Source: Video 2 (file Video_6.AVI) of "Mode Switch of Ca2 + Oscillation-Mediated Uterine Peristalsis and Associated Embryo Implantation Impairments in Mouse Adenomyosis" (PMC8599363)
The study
The authors cut mouse uteri crosswise into living slices 250 µm thick, keep them perfused at about 33°C, and image muscle movement and calcium in normal mice and in a mouse model of adenomyosis.

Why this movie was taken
If it is Video 2, it is part of the basic description of the slice preparation. The slice is from an acta2-R-CaMP1.07 mouse, whose red calcium sensor is expressed only in smooth muscle cells (brighter when calcium rises). Raw fluorescence appears to be shown in false colour, apparently blue for low and red for high. The muscle has an inner circular ring and outer longitudinal bundles. Single panel, 4× objective, about 3 frames per second; printed clock in seconds, 0 to 60. No scale bar; no drug is mentioned for this recording.

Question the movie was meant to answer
Does calcium in the smooth muscle change over time, where in the slice, and how does any change relate to movement of the slice?

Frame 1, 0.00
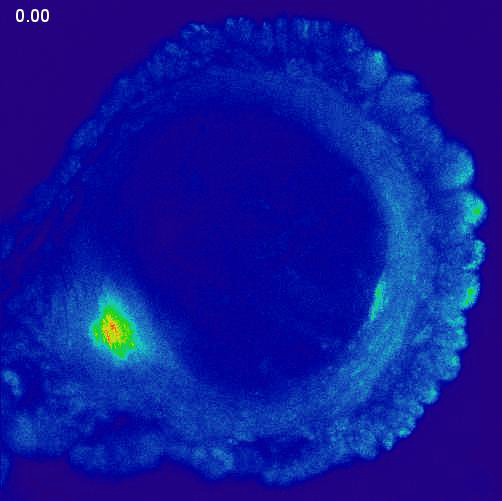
This is a cross-section of mouse uterus in which only smooth muscle carries the calcium sensor R-CaMP, so the two muscle layers show up and the endometrium they enclose stays dark. The circular muscle runs around the endometrium as a continuous band, its cells lying in the plane of the slice. The longitudinal muscle forms the scalloped outer rim, each lobe probably a bundle cut across its fibres.

In other work on myometrium, spontaneous action potentials open L-type calcium channels, calcium-calmodulin activates myosin light chain kinase, and gap junctions pass the excitation between cells. With no drug mentioned, the recording asks whether the slice generates such activity itself, whether the layers act together, and whether movement follows calcium.

At the start most of the muscle gives a low, fairly even signal, consistent with resting calcium. The exceptions are an intense focus in the circular layer on one side, a thin sliver at its inner edge on the opposite side, and a few longitudinal bundles near that sliver. These could be cells already active, but raw fluorescence also rises with sensor amount and tissue thickness, and a persistently bright spot could be damaged, calcium-loaded cells. Only change over time can separate these, and one frame cannot show whether the muscle is contracting.

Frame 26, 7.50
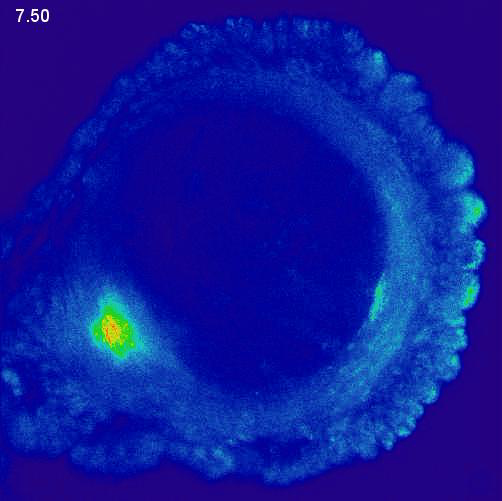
The muscle stays almost entirely quiescent through these 7.5 seconds: neither layer fires, and neither the outer lobes nor the inner edge of the circular layer shifts visibly. The slice is therefore probably between spontaneous events, its cells holding calcium below the level needed to drive contraction, and this stretch can serve as a baseline.

One small group of cells is the exception. At the outer edge of the circular layer, between the focus and the upper ring, R-CaMP creeps up from about 3.5 s by roughly 2% of the display scale, while upper ring and far arc hold within about 0.3%. Slow calcium entry during a pacemaker-like depolarisation, or weak firing of a few cells, would look like this, though a sensor signal alone cannot show membrane potential.

The focus, the sliver opposite and the bright longitudinal bundles keep their brightness and outline. That weakens the idea of a brief calcium transient, and the focus is not recruiting the muscle around it. More sensor, thicker or denser muscle, or steadily calcium-loaded, perhaps damaged, cells now fit better.

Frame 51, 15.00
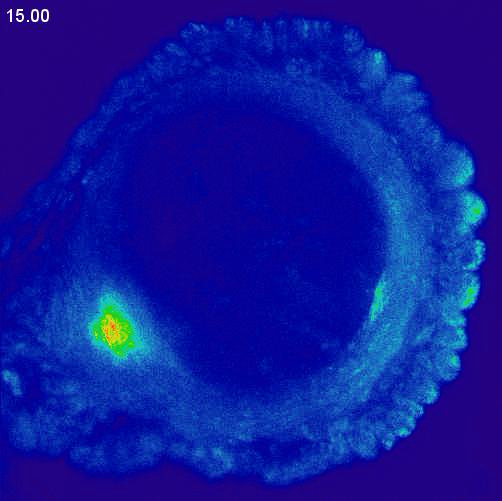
The muscle as a whole stays at rest through 15 seconds, with no coordinated calcium event and no sign of contraction: the outer lobes and the inner edge of the circular muscle hold their positions. A coordinated event, which in other work on myometrium usually lasts seconds and spreads through many cells, should have shown.

The small patch at the outer edge of the circular layer keeps the calcium it has gained, holds nearly level to about 13 s and then begins to climb again, and a fainter haze now extends from it along the wall toward the focus. It is the only clear part of the ring still gaining calcium. These could be cells drifting slowly toward threshold, or firing too weakly to recruit their neighbours. Elsewhere potassium conductances probably hold the membrane too negative for L-type channels to open in numbers.

The focus keeps its brightness and outline without recruiting its neighbours, which further supports a fixed source of signal or a steady calcium load over a transient.

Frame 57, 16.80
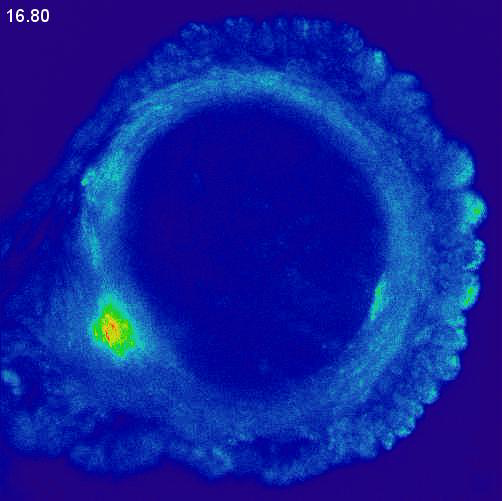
The circular muscle fires: the slice generates its own activity, ending the doubt left by the quiet baseline. The discharge begins in the small patch at the outer edge of the circular layer that had been slowly gaining calcium for more than 10 s. R-CaMP steepens there at 16.2 s and is clearly up at 16.5 s. By 16.8 s, calcium is up along the ring in both directions, back to the focus and much farther the other way. The opposite side is still near baseline.

A slow local rise ending in a fast spreading one fits pacemaker cells reaching threshold, although the true origin could lie deeper in the slice. Covering so much of the ring within about 0.3 s is far too fast for calcium diffusing from cell to cell. Action potentials probably pass through gap junctions along the circumferential fibres, opening L-type channels in each cell.

The focus neither starts the event nor brightens visibly. The longitudinal bundles show no clear rise, so the layers are not yet acting together. Neither layer visibly shifts, so calcium leads any contraction.

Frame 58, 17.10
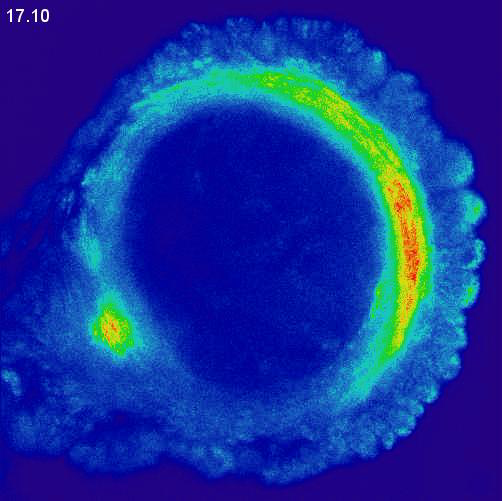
The wave of excitation sweeps around the circular muscle into the arc opposite the focus, where R-CaMP goes from near baseline to the strongest rise so far within 0.3 s. The bright streaks follow the fibres, fitting conduction along circumferential bundles, and calcium falls off toward the tip of the arc, probably the advancing front. The sector between that tip and the focus stays near baseline, so the ring is not yet fully recruited.

The starting patch is already dimming slightly, suggesting a brief discharge there. The distant arc's stronger signal may mean more cells firing together, larger calcium entry through L-type channels, or denser muscle with more sensor. A second, almost simultaneous starting site there cannot be excluded at this frame rate.

The focus stays steady. A few small patches just outside the ring brighten, but the outer longitudinal lobes do not. Neither muscle edge clearly shifts, so calcium still precedes visible contraction.

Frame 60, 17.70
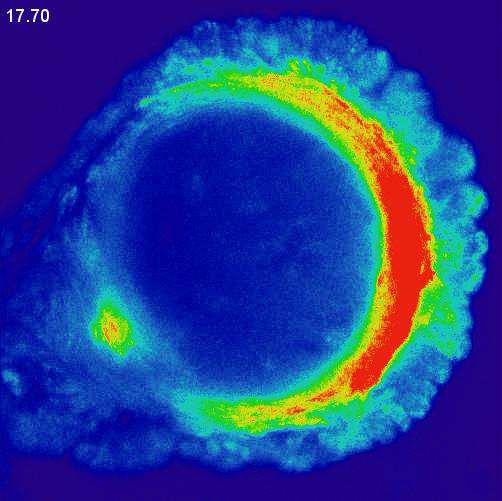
The excitation wave keeps running along the circular muscle into the previously quiet sector, its R-CaMP front advancing steadily until it stops short of the focus at 17.7 s. That orderly advance favours conduction over separate firing sites in this stretch. Behind it, calcium keeps building in the arc opposite the focus, probably through repeated or prolonged L-type calcium entry, though the top of the display scale now hides its true peak. The muscle between the upper ring and the focus instead fades toward baseline, so those cells discharged only briefly.

The muscle has begun to contract. Lobes beside the active arc slide toward the upper ring by 17.4 s, and by 17.7 s the lobes outside the newly active sector have been drawn inward and the upper rim has shifted toward the arc. Visible movement thus trails the first calcium rise by about 0.9 s, but the rise in the strongly active arc itself by only about 0.3 s. Delays of this order leave room for myosin light chain phosphorylation, with strong contraction probably starting where calcium is highest.

Longitudinal bundles beside the active arc now brighten too. Patches with distinct outlines suggest spread between layers, but light scattered from the ring probably adds to the diffuse rise.

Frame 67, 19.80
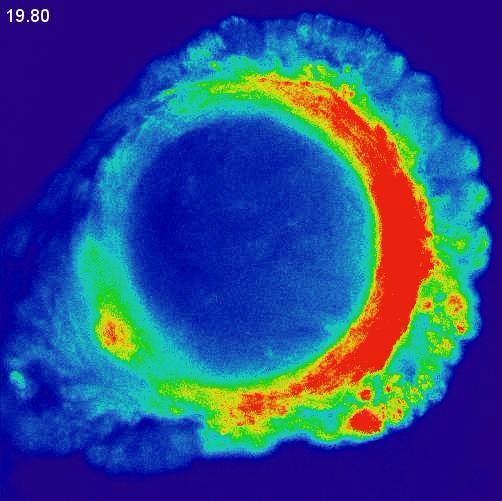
The longitudinal muscle now joins in, but only beside the strongly active arc. Separate bundles light up within about 1.5 s, starting near that arc and then in the next stretch of rim, while some neighbours stay dim and the lobes on the focus side remain quiet. Their sharp outlines make scattered light an insufficient explanation. Excitation probably crosses through muscle bridges between layers, like those described in mouse and rat uterus (PMC7237439, PMC6046083), each bundle firing as a coupled unit, although independent pacing is possible.

The circular muscle discharges repeatedly. Its upper arc dims at 18.9 and 19.5 s and recovers within 0.3 s each time, so discharges recur about every 0.6 s, close to the limit the frame rate can resolve. The opposite arc stays high. The upper ring brightens at 18.3 s, the wall below it at 18.6 s and the focus side by 18.9 s, so the focus side is recruited at least partly from the upper ring, and the ring closes, though weakly there. Renewed action potentials probably sustain calcium entry.

Contraction deepens: the circular layer squeezes the endometrium inward from top and bottom, narrowing that span by about 10%, and the outer wall beside the newly active sector is pulled in and indented.

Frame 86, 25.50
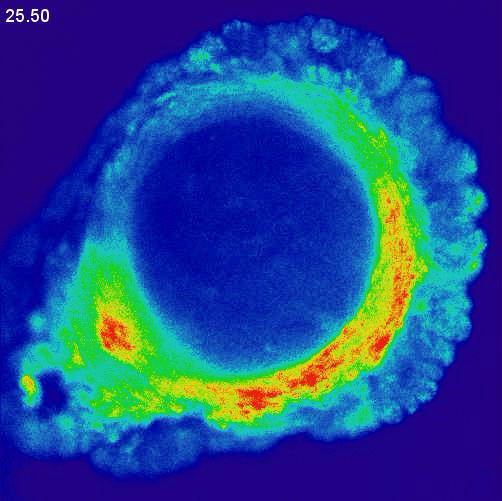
The circular muscle keeps firing, now more slowly and with excitation travelling around the ring the opposite way to the first wave. R-CaMP rises in the upper part of the strongly active arc, then over the upper ring, then down the wall to the focus side. The clearest round reaches the upper ring at 22.8 s, the wall at 23.1 s, the focus and lower wall at 23.4 s, the lower arc at 23.7 s and the upper arc again at 24.0 s. Rounds recur about every 1.2 to 2.1 s. This order fits re-entry, a wave circling the ring and finding recovered muscle ahead of it. A pacemaker in the arc is still possible, because the lower wall sometimes brightens before the focus. The last round reaches the focus at 25.5 s while the arc is fading.

Calcium between rounds probably falls by pumping and reuptake, but the ring outline barely relaxes, perhaps because myosin dephosphorylates more slowly.

The focus now brightens with its surroundings at 23.4 and 25.5 s and dims between. Scattered light may contribute, but responsive cells now look likelier than purely damaged ones.

The longitudinal bundles fade after one burst, the largest lasting to 22.8 s, while the ring continues. Transmission between layers is therefore not obligatory.

Beside the dark opening outside the focus, a crescent brightens and stays bright through the ring's dips. It is possibly vessel-wall smooth muscle with its own calcium control.

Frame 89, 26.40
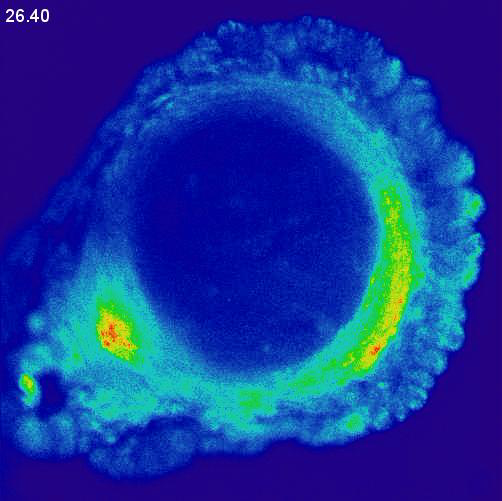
The circular muscle stops firing for now and clears its calcium. R-CaMP falls together along the lower wall, from near the top of the scale to only modestly raised within 0.9 s, with no visible wave front. That fits cells that have repolarised, closing L-type channels while sarcoplasmic reticulum and plasma membrane pumps, probably helped by sodium-calcium exchange, remove calcium; sensor unbinding may stretch the decay. The arc opposite the focus falls too but stays highest, having started high.

At the earlier pace of about 2 s, the upper arc should be brightening again by now, yet it keeps dimming. The re-entering wave may have been blocked or its pacemaker may have paused; whether the burst is over is still open.

Around the focus calcium drops while its core stays bright, suggesting responsive muscle around a fixed bright source. The crescent beside the opening persists, as do a few longitudinal bundles. The ring hardly widens, so relaxation lags calcium.

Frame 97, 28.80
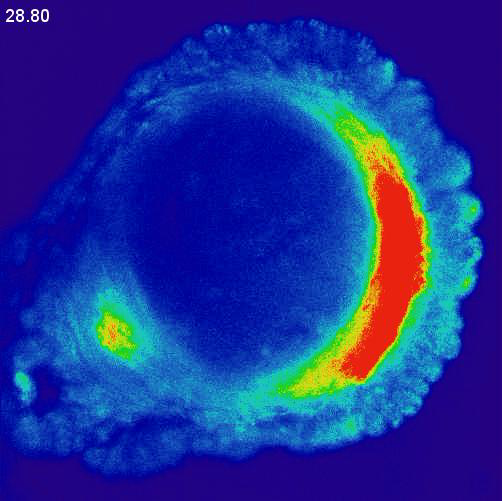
The circular muscle fires again after a pause of roughly 3 s, so the burst was not over, and this discharge starts somewhere new. Calcium drifts down until 27.9 s, then R-CaMP rises modestly in the lower and middle part of the arc opposite the focus at 28.5 s. By 28.8 s most of that arc exceeds the display scale, with the signal tapering into the upper ring and lower wall. The upper arc had not brightened beforehand, which argues against re-entry from there. A pacemaker within the active arc, spreading both ways, fits better; the slow foot is probably depolarisation towards threshold, then regenerative L-type calcium entry.

During the pause the muscle partly relaxed: the ring widened slightly and the upper rim and the tissue around the opening moved outward, trailing the calcium fall. The new discharge has not yet visibly reversed this.

The crescent beside the opening now fades, so its calcium was prolonged rather than steady. The focus's core also dims, so it is not a purely fixed source. The longitudinal bundles show no new burst.

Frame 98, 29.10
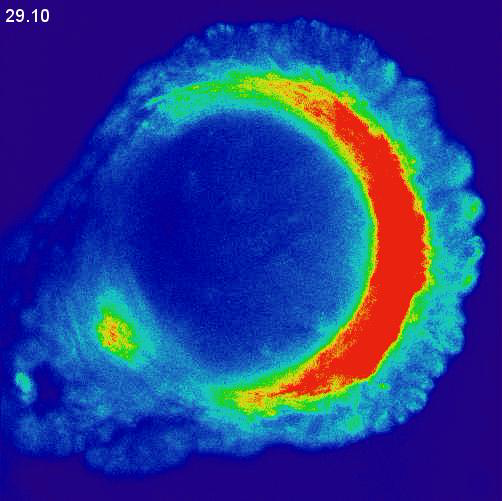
The new discharge conducts outward in both directions from the arc opposite the focus, supporting a pacemaker within that arc. In 0.3 s R-CaMP rises through the whole upper ring to its far shoulder, while the lower-wall front advances less far. The upper ring again carries excitation away from the arc, the reverse of the first event, so this muscle conducts both ways and the leading site can move. Thin fibre strands light up ahead of the broad front at the shoulder, fitting gap-junction conduction along circumferential bundles. The slower lower wall may be less well coupled, or still partly refractory because it was active late in the last burst.

The wall on the focus side has not been recruited, and the focus stays about level. The longitudinal bundles show no distinct burst; the faint glow beside the arc is probably scattered light.

Contraction is just restarting. Lobes beside the arc slide a little toward the upper ring and the lower wall begins to move inward, about 0.6 s after the first calcium rise in the arc, so calcium again leads.

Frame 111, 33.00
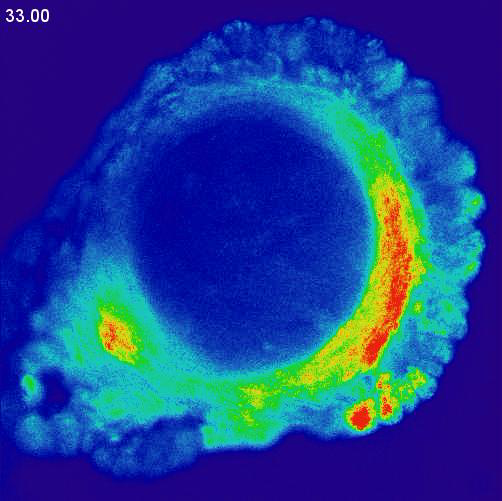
The circular muscle fires a short train, and excitation from the arc opposite the focus now reaches the whole ring by two routes. One front runs over the upper ring and down the focus-side wall by 29.4 to 29.7 s, the other crosses the lower wall, and the two meet around the focus by about 30.0 s. Meeting fronts should cancel, each running into refractory muscle. The upper ring then refires near 30.6 and 31.5 s. The second of these passes down the focus-side wall to the focus by 32.1 s, as the wave did in the previous train. At 32.1 to 32.4 s the lower arc rebounds from a dip but the upper arc does not, so a late discharge probably failed to conduct upward through refractory or poorly excited muscle. By 33.0 s calcium is falling around most of the ring, as pumping overtakes entry.

The longitudinal muscle is recruited again: one bundle beside the lower arc rises at 29.7 s and neighbours follow. They remain intense at 33.0 s while the ring fades, so they sustain their own discharge once triggered, probably from the ring.

Contraction returns: the focus-side wall and opening are pulled inward and the lower outer wall becomes indented. This deformation persists as ring calcium falls.

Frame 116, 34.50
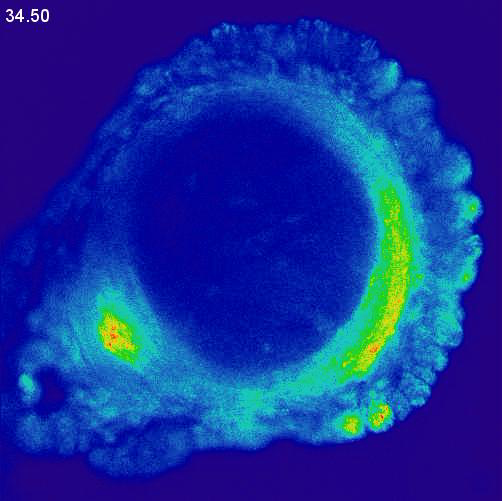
The circular muscle stops firing and clears its calcium. R-CaMP falls in the arc opposite the focus and in the lower wall together, with no travelling front, as expected if the cells have repolarised and pumps now outpace entry. Most of the drop comes in the first 0.6 s, followed by a slower tail. Slow pumping at lower calcium, sensor unbinding or a little residual entry could explain that tail. The arc remains the brightest part of the ring.

The longitudinal bundles also quieten, but later than the ring. The largest fades from above the display scale to below its neighbour, which dims less, so adjacent bundles recover separately. The focus's core stays bright while its surround fades, again suggesting a fixed source among responsive cells.

The muscle starts relaxing: the ring widens slightly, the lower wall's indentation flattens and the focus-side wall moves outward, trailing the calcium fall. The earlier pause lasted about 3 s, so the burst may not be over.

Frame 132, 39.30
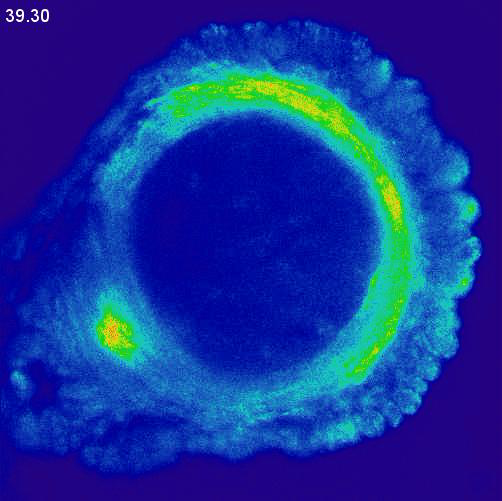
The circular muscle fires again after its longest pause since activity began, about 6 s, and the leading site appears to have moved back toward the upper ring. While the arc opposite the focus is still losing calcium, R-CaMP rises in a thin strand of fibres at the inner edge of the upper shoulder, faintly at 37.8 s and more clearly at 38.4 s. By 39.3 s the whole upper ring is active, tapering down the focus-side wall, while the lower arc has barely changed. The strand is probably slowly depolarising or weakly firing cells that brought their neighbours to threshold, although the true origin could lie deeper. From there the wave probably runs both ways, reversing the previous direction in the upper ring.

During the pause the muscle relaxed further: the lower outer wall filled out and the opening moved outward. The lower longitudinal bundles lost nearly all their extra calcium by 36.9 s and have not refired. No new contraction is visible yet, so calcium leads again.

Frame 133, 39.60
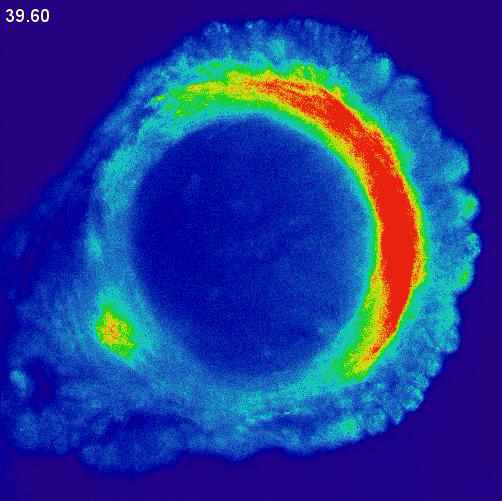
The circular muscle carries the new discharge from the upper ring into the arc opposite the focus. Within 0.3 s R-CaMP passes the top of the display scale from the upper ring to low in the arc, tapering at the arc's lower tip, while the lower wall barely rises. This supports the expected downward run, probably gap-junction conduction with regenerative L-type entry. However, nearly the whole arc rises within one sampling step, so near-simultaneous firing of a site within it cannot be excluded.

The far upper shoulder, where the strand appeared, has levelled off. Starting site and strongest calcium rise are thus different places, as in the first event. Spread toward the focus stays weak, limited to a faint rise along that wall.

Contraction is restarting: the lobes beside the arc slide toward the upper ring about 0.6 s after its broad calcium rise began, probably pulled by its shortening. The longitudinal bundles there show no new burst, so they move passively.

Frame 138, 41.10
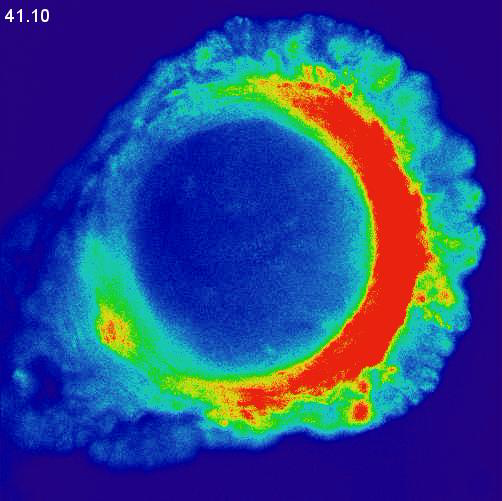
The circular muscle conducts the discharge on around the ring as one orderly wave. Its R-CaMP front leaves the lower tip of the arc, crosses the lower wall by 40.2 s and reaches the focus by 40.5 s, then goes little farther. The wall above the focus had already been excited from the upper ring at 39.3 to 39.6 s and is still raised, close to the highest level it reaches in earlier discharges. The two fronts therefore probably meet near the focus and stop there, each facing refractory muscle. That wall's signal is weak in every discharge so far, perhaps because it has less muscle or less sensor. The arc stays above the display scale, probably through repeated or prolonged L-type entry, while the far upper shoulder fades.

The longitudinal muscle follows. One bundle beside the lower arc brightens from 40.5 s and is intense by 41.1 s, and small bundles beside the middle arc light up too. Their lag behind the neighbouring ring again fits triggering across the layers. Upper-rim bundles rise only modestly.

Contraction is now clear: the lower wall presses the endometrium inward and its outer edge indents, within about 1 s of its own calcium rise. The focus's surround brightens while its core barely changes.

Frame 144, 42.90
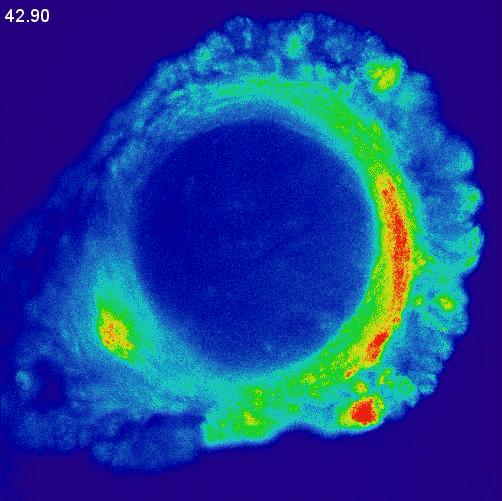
The circular muscle fires a last round, then stops and clears its calcium. R-CaMP brightens in the upper ring at 41.4 s, along the focus side and lower wall at 41.7 s, in the upper arc at 42.0 s and in the upper ring once more at 42.3 s. This is the same order of travel as in the first train, and again fits a wave circling the ring or a site in the arc refiring. The focus side does not brighten after 41.7 s and the lower wall declines from 42.3 s, so the final discharge dies out before getting there. The ring then falls steeply through 42.9 s. The middle arc clears last, probably because it started higher, and saturation could hide its own dips.

The longitudinal bundles outlast the ring again. The one beside the lower arc stays intense, and a sharply outlined bundle on the upper rim brightens by 42.0 s, so recruitment reaches that rim too. Small bundles beside the middle arc fade, showing separate recovery.

Contraction persists as calcium falls: the lower outer wall stays indented, and the inner edge of the ring hardly widens. Myosin probably remains phosphorylated, or bridges detach slowly. The focus's core remains bright as its surround fades.

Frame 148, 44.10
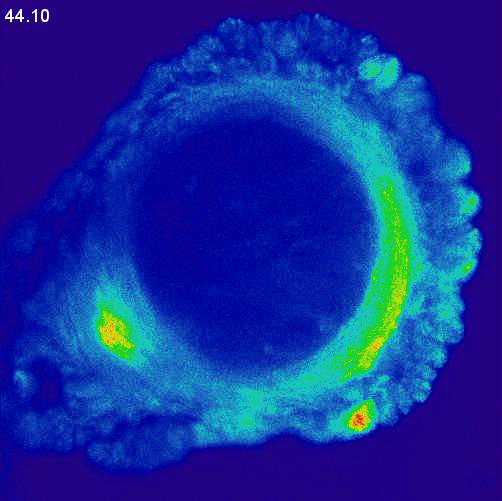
The circular muscle stays silent and keeps clearing calcium, with no new discharge anywhere in the ring. R-CaMP falls in the upper ring, the arc opposite the focus and the lower wall together, fastest in the first 0.3–0.6 s and then in a slower tail. That repeats the pattern of the last pause: pumps and exchangers probably outpace entry once L-type channels close, with slower removal or sensor unbinding stretching the end. The lower part of the arc stays highest.

The longitudinal bundles recover more slowly and separately. The one beside the lower arc shrinks to a small bright core, while the upper-rim bundle fades faster and resolves into two adjacent units.

Relaxation now becomes visible, trailing the calcium fall by about a second: the ring widens slightly, the lower outer wall's indentation flattens, and the bundle beside the lower arc moves back outward. The focus's core again holds while its surround fades. Since earlier pauses lasted about 3 and 6 s, the muscle may fire again.

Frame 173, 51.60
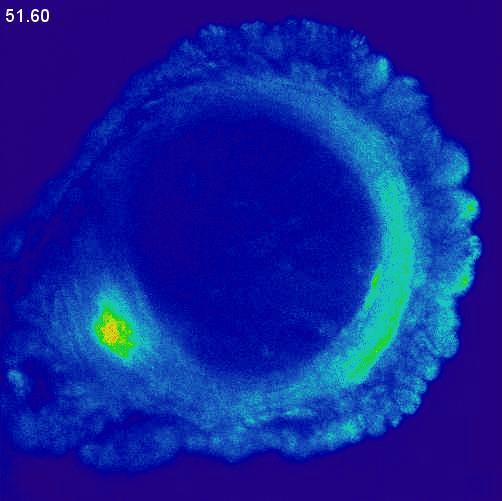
The circular muscle stays silent for the whole interval. With no new discharge since about 42 s, this is already the longest pause since activity began, so the burst may be over. R-CaMP keeps falling along the arc opposite the focus without any travelling front, and its lower part is still raised at 51.6 s. A tail this many seconds long is hard to blame on sensor unbinding alone; slow calcium removal or a small residual entry probably contributes.

As the arc dims, the thin sliver at its inner edge stands out again, much as it did at the start. Like the focus's core, it outlasts the discharges, so both probably hold more sensor, denser muscle or a steady calcium load.

The longitudinal bundle beside the lower arc loses most of its extra calcium by 45.3 s, then fades slowly.

The muscle relaxes further: the lower outer wall fills out, mostly by about 48 s, and the opening moves outward. Since this happens while arc calcium is still somewhat raised, the remaining level is probably too low to sustain much force.

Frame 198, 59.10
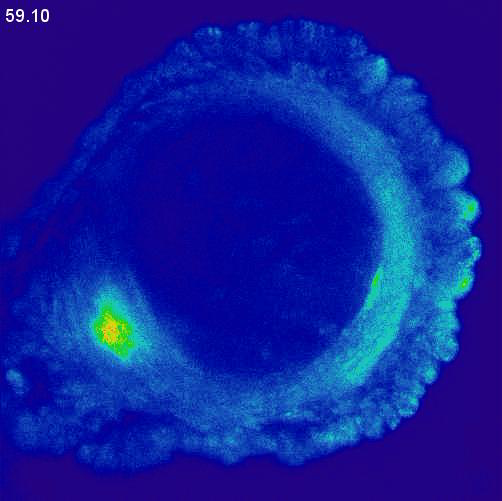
The circular muscle stays silent, so its cells have now gone about 17 s without firing, at least as long as the quiet recorded before the first discharge. The burst of roughly 26 s is therefore probably over. One burst between two quiet periods fits phasic activity, though the movie is too short to show a regular cycle.

R-CaMP keeps falling slowly along the arc opposite the focus, without a front, and the lower arc's bright outer fibres blend into their neighbours. The focus's core and the sliver hold their brightness, so bleaching is an unlikely cause; slow calcium removal or dwindling entry fits better. The arc still exceeds the rest of the ring, so recovery is probably incomplete.

The longitudinal bundle beside the lower arc fades a little further, and no bundle refires. The lower outer wall and upper rim settle slightly outward, consistent with a last slow phase of relaxation, most of the movement having ended earlier.

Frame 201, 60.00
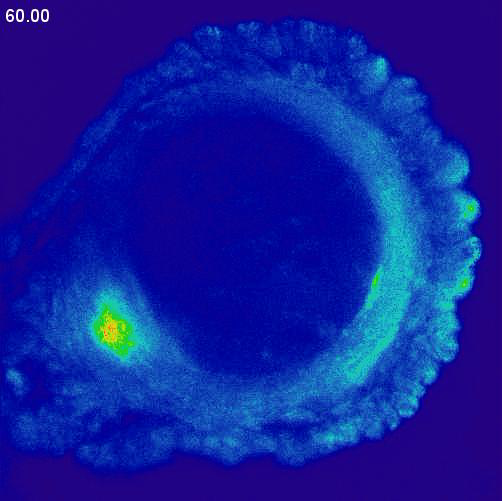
The circular muscle stays at rest to the end of the recording. R-CaMP shows no change above flicker in either layer, and neither muscle edge moves. The cells have now gone about 18 s without a discharge, slightly longer than the quiet before the first one, so the burst probably ended, though a later one cannot be excluded. The arc opposite the focus remains the brightest stretch of the ring outside the focus, and any further calcium decline there is too slow to resolve in 0.9 s. None of the three places that led earlier discharges is clearly gaining calcium again.

Over the minute, the slice generated one burst of repeated discharges. They were strongest in that arc, spread along the ring from shifting sites and in both directions, and recruited some longitudinal bundles later. Clear movement followed the first calcium rise of each train by about 0.6 to 0.9 s, and relaxation trailed its fall. That order fits excitation driving force through calcium, probably by L-type entry and myosin phosphorylation, but without blockers or voltage recording the movie cannot prove that pathway.

